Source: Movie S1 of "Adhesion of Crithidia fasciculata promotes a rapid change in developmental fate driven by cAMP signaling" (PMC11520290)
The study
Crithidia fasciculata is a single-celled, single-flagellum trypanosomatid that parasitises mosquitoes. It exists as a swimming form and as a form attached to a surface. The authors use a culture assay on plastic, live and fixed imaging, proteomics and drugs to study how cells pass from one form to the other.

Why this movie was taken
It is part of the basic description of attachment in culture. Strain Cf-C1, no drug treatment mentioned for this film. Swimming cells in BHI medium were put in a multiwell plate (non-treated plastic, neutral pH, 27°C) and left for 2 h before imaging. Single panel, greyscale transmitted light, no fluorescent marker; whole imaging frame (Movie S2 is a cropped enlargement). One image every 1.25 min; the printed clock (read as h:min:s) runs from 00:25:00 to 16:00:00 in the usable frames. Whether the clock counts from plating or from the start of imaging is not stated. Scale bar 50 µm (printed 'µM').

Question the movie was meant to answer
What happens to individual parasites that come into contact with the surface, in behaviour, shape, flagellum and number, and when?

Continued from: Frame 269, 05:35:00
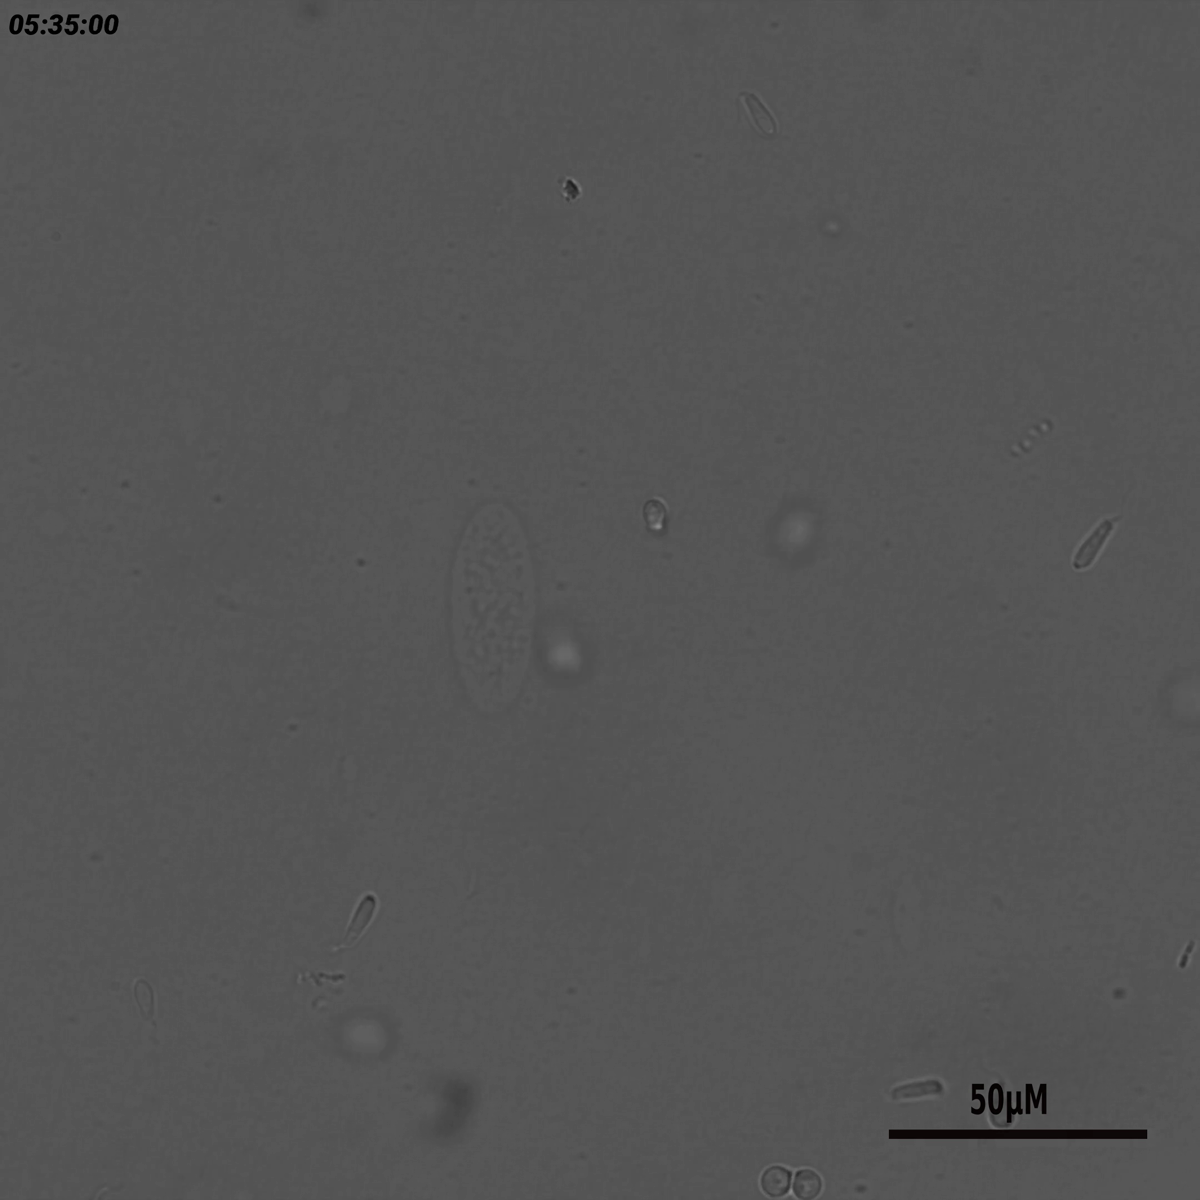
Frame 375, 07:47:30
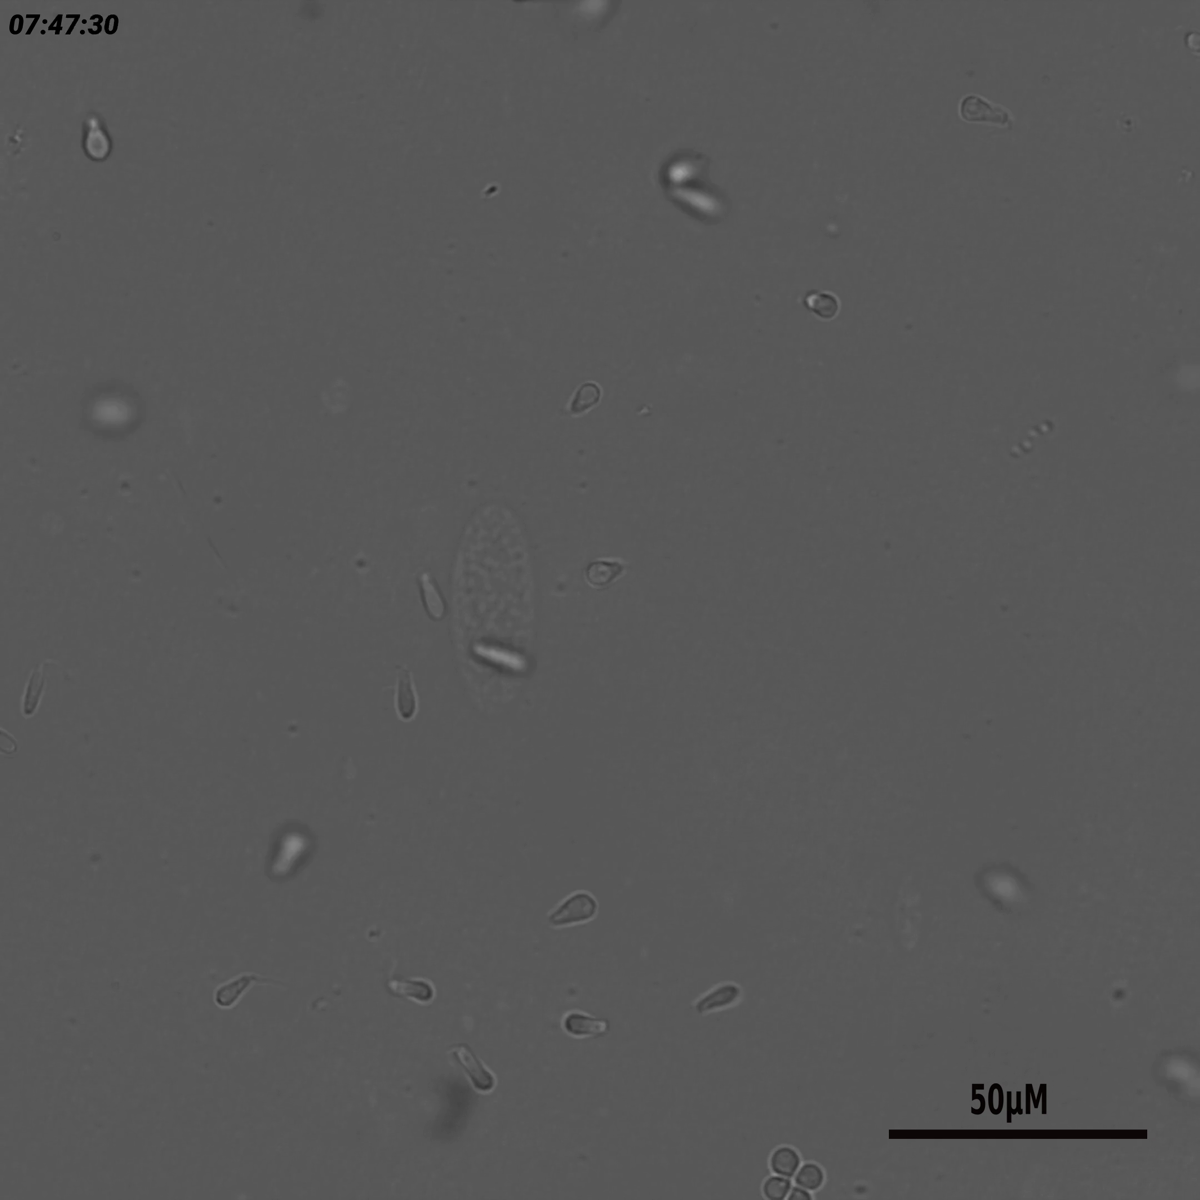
The founder family has divided again and two new parasites have settled near the centre. At the lower edge one sister furrowed at about 06:37 and had parted by 06:57; the other followed about half an hour later, giving four cells of 5–5.5 µm by 07:30. The cycle therefore took roughly 4.3–5 hours, and the retained daughters form an early rosette.

The first central settler arrived at 05:40 as a two-lobed body, probably a swimmer finishing division. Its halves parted within minutes; one left by 05:50 and the other stayed, pivoting about its narrow end. The flagellum projecting from that end was about 5 µm long at first and could no longer be seen by about 07:05, while the body became broader. A second, single pear-shaped cell arrived at 06:35 and also pivots in place; its flagellum has gone from about 5 to 2–3 µm. Both fit flagellar shortening during settlement, although part of so thin a filament could be out of focus.

Elsewhere, about a dozen single cells are in focus and their earlier sites are empty, so most contacts remain brief.

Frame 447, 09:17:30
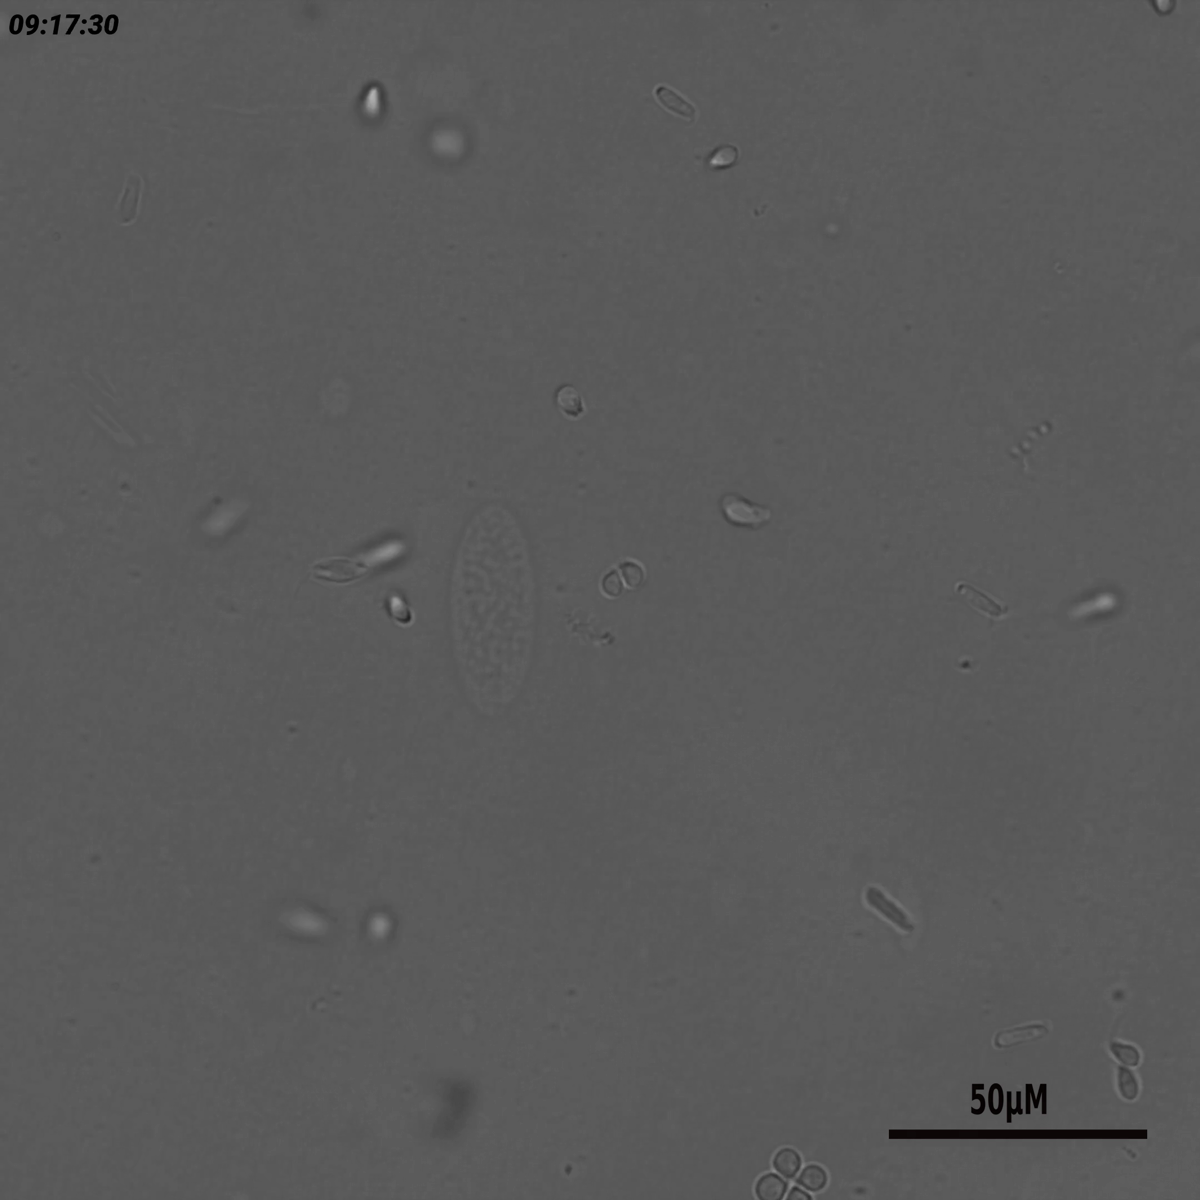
The first central settler has made its first division on the plastic, about 3.4 hours after landing. It drew in its narrow end and was spherical and grainy by about 08:40; a furrow appeared near 09:00, and by now two cells, each about 5 µm across, meet at the same place. The second central settler keeps swinging its body about a narrow end that stays within a few micrometres. It has become rounder, and the short flagellum seen there was down to a faint stub by about 08:15 and then lost from view. Rounding and flagellar loss therefore precede division.

A pair at lower right arrived at 08:37 as two half-cells separated by a straight seam, so it is probably another swimmer that settled while finishing division. The sisters opened apart by 08:45, both with projecting flagella, and have stayed in contact for 40 minutes. One still shows a free flagellum of about 6 µm that changes direction, so anchorage may lie near the flagellar base.

The older rosette keeps its four visible cells in place, slightly spread and perhaps larger. Most other parasites are still turning over.

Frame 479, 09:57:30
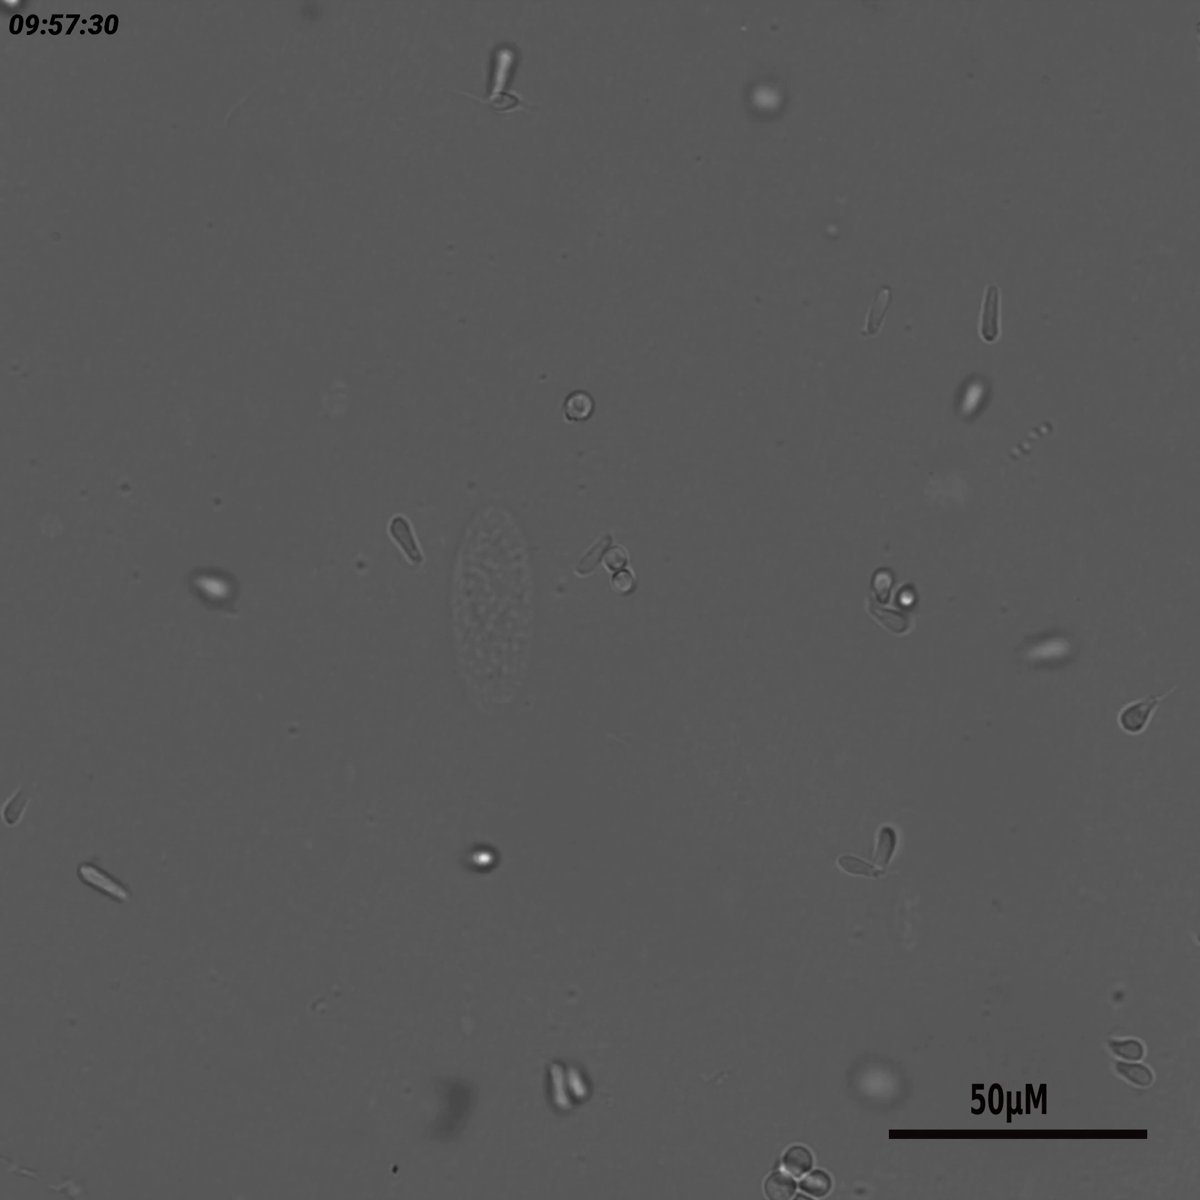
The settled parasites are holding on and remodelling while most others still come and go. The second central settler has drawn in its narrow end and become almost spherical, about 6 µm across, within about 2 µm of its earlier place. Rounding on the spot fits preparation for division, but no furrow or flagellum is resolved.

The neighbouring central pair also persists and has rounded; its axis has swung while its midpoint moved under 2 µm, as expected of attached sisters. A slender parasite now touches it, more likely a visitor than a third daughter given its different shape.

The lower-right pair has stayed put, one cell keeping its position while its partner swings; the steadier cell still projects a flagellum of about 5 µm. A further foothold has begun near the top: two short flagellated cells, probably sisters, lay side by side there from about 09:30, one left by 09:50, and the other remains, pivoting about its narrow end.

In the older rosette the visible cells are about 6 µm across, consistent with growth; the lowest is cut off by the image edge. A new V-shaped pair and a loose trio have yet to show they will stay.

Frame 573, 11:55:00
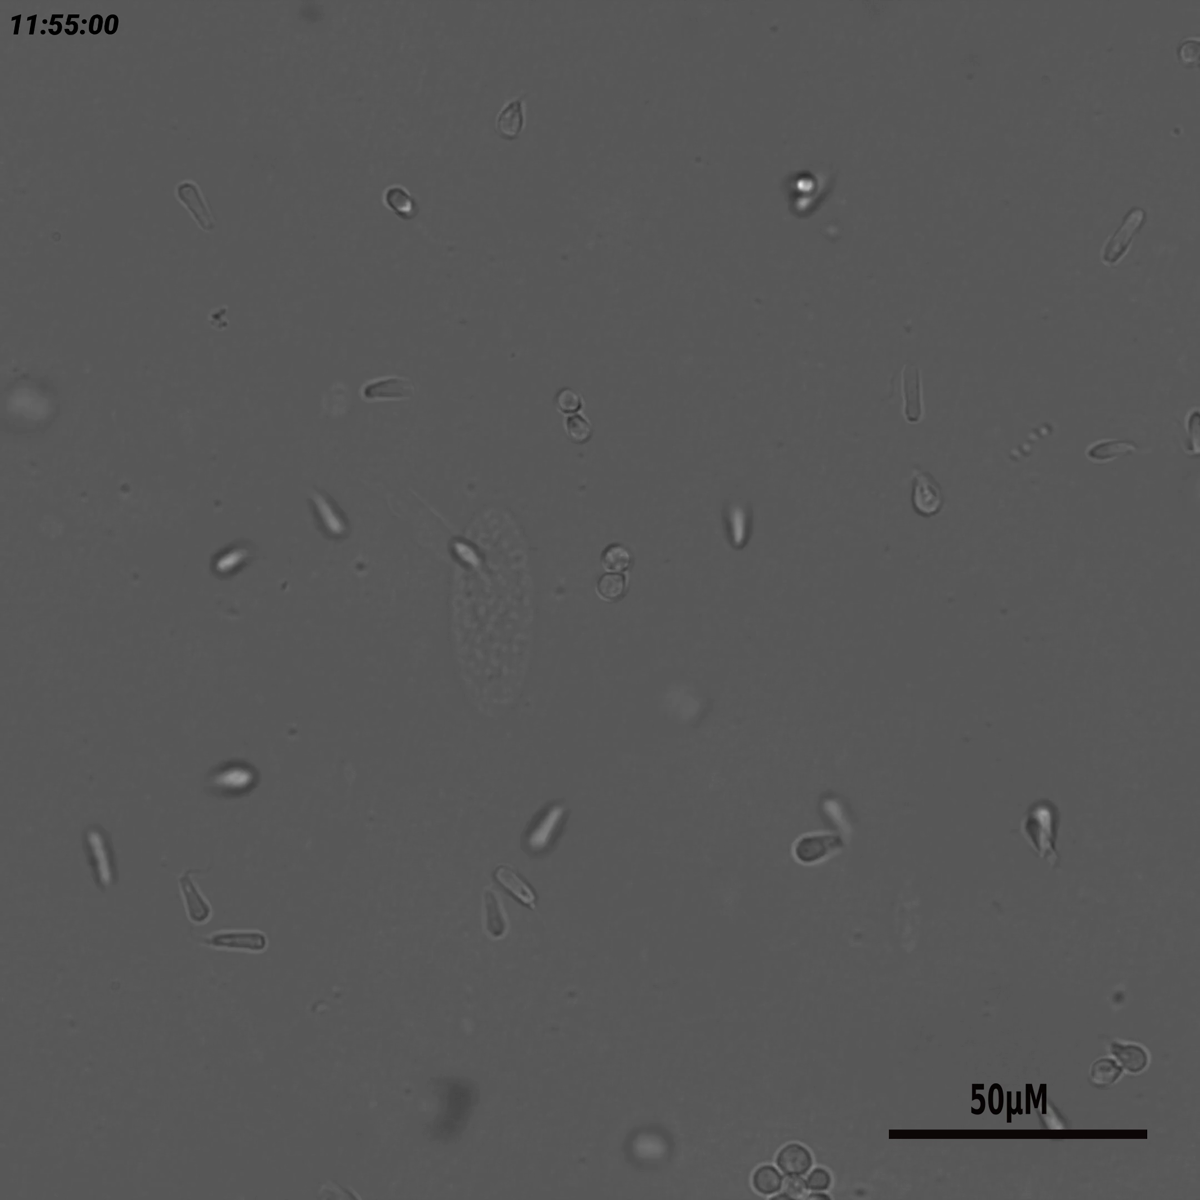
The attached parasites are now multiplying in several places. The spherical second central settler gained a furrow at about 10:17–10:25 and had become two touching cells by 10:32, less than four hours after landing. Each is about 5 µm across against 6 µm before, with their midpoint within about 2 µm of its old position.

The older rosette has added cells one at a time: its left member divided at about 10:50 and its right member between 11:25 and 11:45, while the top cell has grown to nearly 7 µm undivided. About six cells are visible, some cut off by the image edge, so siblings have fallen out of step. A round cell came in at the upper-right edge by about 10:15, stayed, and probably divided near 11:45.

The first central pair has grown to about 5.5–6 µm and lost its slender companion. In the lower-right pair both cells have become broader, and the visible flagellum of one has gone from about 5 to about 2 µm, as expected of settling cells. The top settler still pivots about its narrow end.

The V-shaped pair and loose trio left within 20 minutes, so most swimmers still do not stay.

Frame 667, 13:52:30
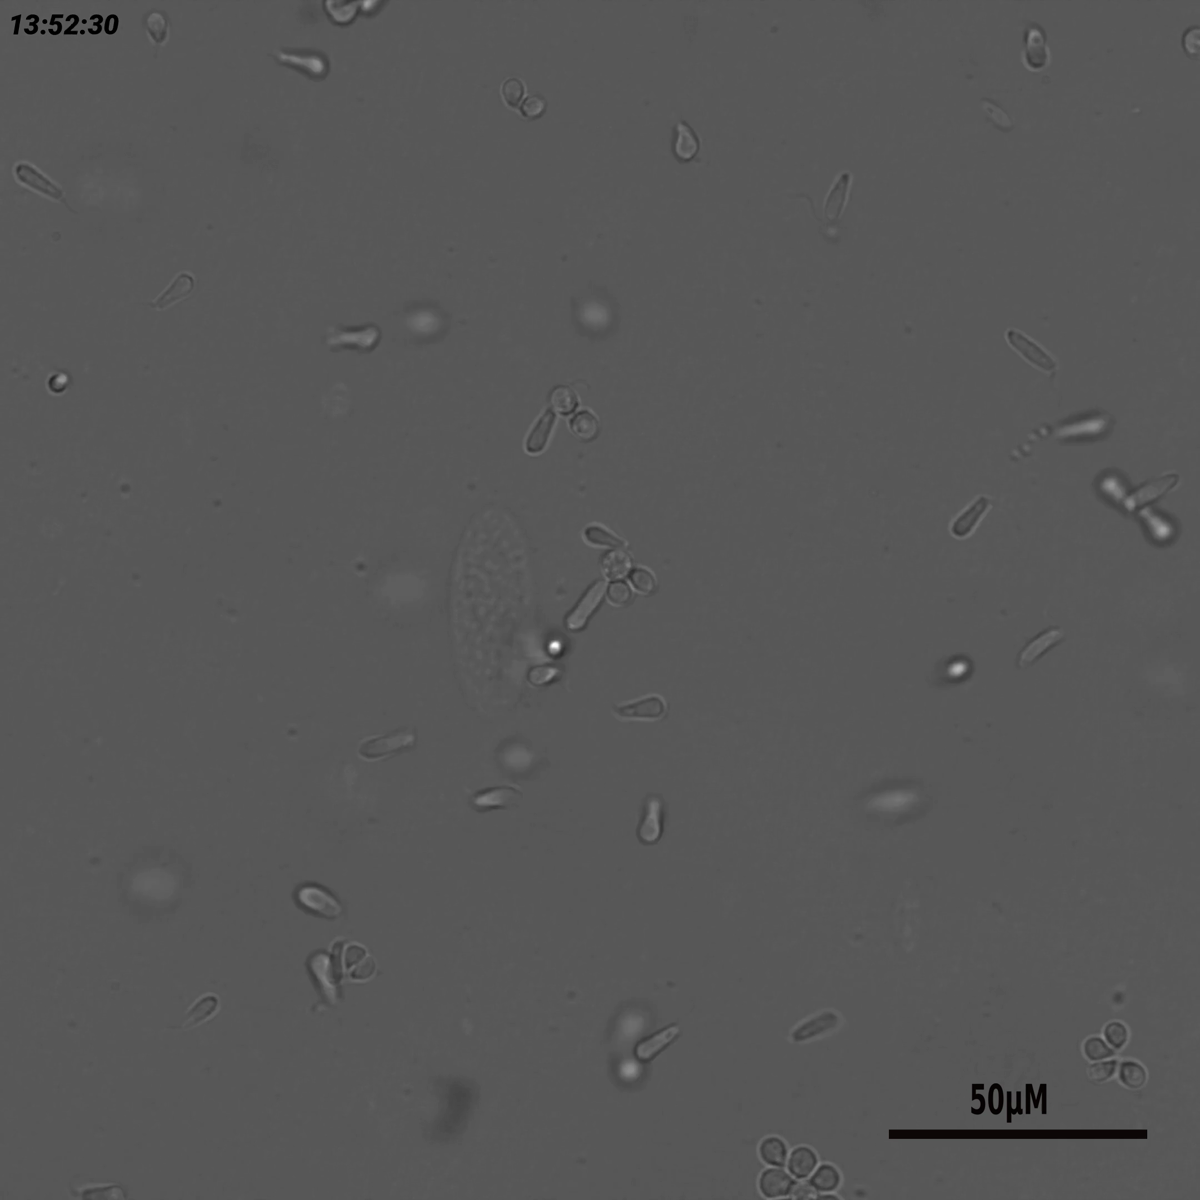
Division on the plastic is now building rosettes at several footholds, with sisters out of step. In the lower-right pair one cell cleaved at about 12:07–12:27 and the other between 13:20 and 13:40, leaving four smaller cells whose narrow ends converge. In the first central pair one sister divided at about 13:02–13:17, four hours after the pair formed, so it now has a third cell; the other is large and grainy. The oldest rosette's 7 µm top cell split by 12:17 into two cells, now 5–5.5 µm. The top settler rounded, furrowed by 13:17 and is now two small cells within about a micrometre of the same spot. The second central pair has grown slightly without dividing.

New settlers have also come while dividing. A two-lobed parasite reached the upper left at about 12:25; its halves parted, one left by 12:52 and the other stayed. At lower left a body with a deepening furrow landed at 13:40 and is now separating into two cells, with a visitor against them.

Slender parasites touch both central groups and are probably visitors. Most single cells still come and go.

